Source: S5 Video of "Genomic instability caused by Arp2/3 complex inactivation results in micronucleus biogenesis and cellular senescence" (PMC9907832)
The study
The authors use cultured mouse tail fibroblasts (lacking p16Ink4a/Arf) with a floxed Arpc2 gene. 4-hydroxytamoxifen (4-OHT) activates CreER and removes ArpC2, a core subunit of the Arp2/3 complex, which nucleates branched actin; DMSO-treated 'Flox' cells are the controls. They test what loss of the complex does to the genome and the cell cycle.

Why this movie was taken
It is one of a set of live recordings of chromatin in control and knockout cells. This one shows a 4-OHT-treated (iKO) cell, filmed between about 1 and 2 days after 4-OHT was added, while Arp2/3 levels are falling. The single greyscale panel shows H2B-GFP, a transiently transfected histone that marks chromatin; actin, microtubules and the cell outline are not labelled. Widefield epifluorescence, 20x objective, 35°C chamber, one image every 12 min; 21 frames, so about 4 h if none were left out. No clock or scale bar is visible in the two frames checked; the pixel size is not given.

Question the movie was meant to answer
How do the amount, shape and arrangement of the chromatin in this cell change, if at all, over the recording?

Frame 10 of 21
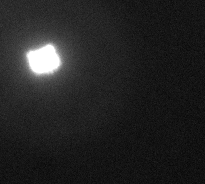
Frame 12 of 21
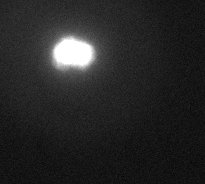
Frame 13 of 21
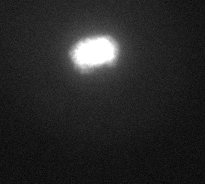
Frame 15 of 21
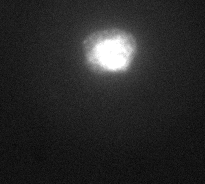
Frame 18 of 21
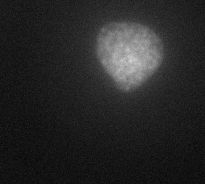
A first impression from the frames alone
The genome condenses, forms a plate-like bar, then returns to a single nucleus with no visible division. Seen: a bar forms (frames 6-9), becomes one compact mass (10-13), loosens (14-17) and ends as one larger nucleus (18-21). No two well-spaced sets and no second nucleus appear in any frame. Earlier measurements in the notes put final H2B-GFP at about 1.1 times the starting total, against a little under half in each Flox daughter. Inference: the replicated genome was probably kept in one nucleus, giving a tetraploid cell, through slippage or failed segregation. This is notable because plate formation largely succeeded, so the failure seems to lie late, at anaphase or afterwards, and not at mitotic entry. These cells lack p16/Arf, which may allow such a cell to keep cycling. The result concerns one cell and does not establish that Arp2/3 loss caused it.

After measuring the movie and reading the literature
Cell enters division, then re-forms one nucleus
In this movie one cell losing the Arp2/3 actin machinery packed and lined up its chromosomes, never visibly pulled them apart, and rebuilt one nucleus holding all the chromatin signal, an event the source paper itself shows and counts.

What was not tested comes first. The movie has no DNA stain, cell outline, depth sections or spindle marker. Ploidy, failed cytokinesis, cause and mechanism cannot be established from it.

What is seen is clear. One cell condenses its chromatin, passes through a ring (frame 5) and a bar-shaped plate (frames 6-9), shrinks to a block (frame 10), loosens and ends as one nucleus. There is one object in 21 of 21 frames. The final H2B-GFP total is 1.10 times the start, in unsaturated frames. In 4 of 4 Flox daughters the value is 0.40-0.44. The chromatin signal therefore stayed together, and retention of the replicated genome in one nucleus is the likely reading.

It is not new. This movie is Fig 5B, first row, captioned as premature mitotic exit. The authors say such cells fail to enter anaphase and return to interphase with twice the normal chromatin, and count about 30% of 70 iKO cells against 10% of 71 Flox cells. The comparison the first reader asked for largely exists. Because Flox cells also do it, it is a matter of frequency and not an event peculiar to the knockout.

Two parts of the interpretation are not supported. Failure 'at anaphase or afterwards' is not shown: no separation is visible. A small one cannot be excluded, because my split test scored only 10 on a true early split in S4, and frames are saturated and 12 min apart. Continued cycling is not shown either. The paper reports p53-p21 arrest, and G2/M-content cells are not increased in iKO at 6 or 9 days. Flow cytometry there does not exclude later cycling of a few cells.

The outcome appears in S6 and S7 (2 of 5 movies opened), both selected by the authors, and not in S1, S2 or S4. Nuclear enlargement does not repeat.

One detail is not described in the passages read: in 3 of 3 filmed iKO exits the chromatin is smallest and nearly round in one frame before loosening. Rechecking weakened this. It holds at low and middle thresholds but fails at high ones, and a similar shortening of the long axis accompanies normal Flox anaphase. The measured signal also dips in that frame, so a focus or saturation effect may contribute. Clustering at mitotic exit is already known. It could mean that the exit programme starts without chromatid parting, but that is a lead with no marker behind it.

Verdict: real, correctly seen, and the source paper's own illustrated and counted result.

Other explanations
First two are sub-routes to the same one-nucleus outcome. 1. Attempted anaphase, sisters separating slightly and rejoining (about 20%). For: between frames 9 and 10 the long axis drops 51 to 37 px and the short axis rises 26 to 33 px; in 2 of 2 Flox movies the long axis also drops at anaphase (52 or 54 to 32 px in S1, 53 to 35 in S2, threshold 110). Against: no gap in movie or figure, though my test is weak for small gaps. 2. Slow checkpoint slippage (about 20%). For: one-nucleus exit is its textbook outcome. Against: compaction comes about 1 h after the ring in frame 5, and slippage from a sustained arrest usually takes hours (established knowledge). No checkpoint or cyclin B marker, so untested. 3. Two daughters overlapping in depth (under 5%). Against: smooth return to one rounded nucleus; in 2 of 2 Flox movies the pair separates sideways. Widefield cannot fully exclude it. 4. Lost daughter (under 2%): contradicted by the signal total. 5. Gain or splice artefact (under 2%): stable background, no duplicate frames. 6. Light damage or H2B-GFP load as a contributor: untested.

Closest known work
Nearest: PMC9907832 (source; opened): same cell, same reading, already counted; nothing of the main finding is left as new. The rest opened at selected passages only. PMC6274067: review of slippage to tetraploidy; same outcome, but under microtubule poisons. PMC6520610: Arp2/3 inhibition reduces spindle actin and disorders congression; one-nucleus exit not in the passages read. PMC3343085: tetraploidy by cytokinesis failure, mostly two nuclei with bridges; here one nucleus and no bridge seen. PMC8786303: chromosomes cluster and reach maximal compaction at mitotic exit, also when exit is forced chemically; nearest to the compact stage noted under novel_case. What is left there is only that it appears in 3 of 3 filmed iKO exits. Not opened: PMC4891019, PMC10577266.

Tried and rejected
Lost daughter: rejected by totals. Hidden split: none found, but the test nearly misses a true early split, so only large separations are excluded. Disc rotation alone: rejected by the shortened long axis. Defocus at frame 10: lateral edge gradient unchanged (269 against 238-299), but a height change remains possible because the total falls to 215k and then jumps to 292k in frame 11. General nuclear enlargement: not repeated; half-max area falls in S6 (2,301 to 2,038) and S7 (3,011 to 2,413). Smallest area as a mark of exit: weakened, since it depends on threshold. S4 totals unused because background and gain change; S7 totals affected by cropping a neighbour. Access to a sixth movie (S3) was refused. Searches found no other report of one-nucleus exit in Arp2/3-null fibroblasts.

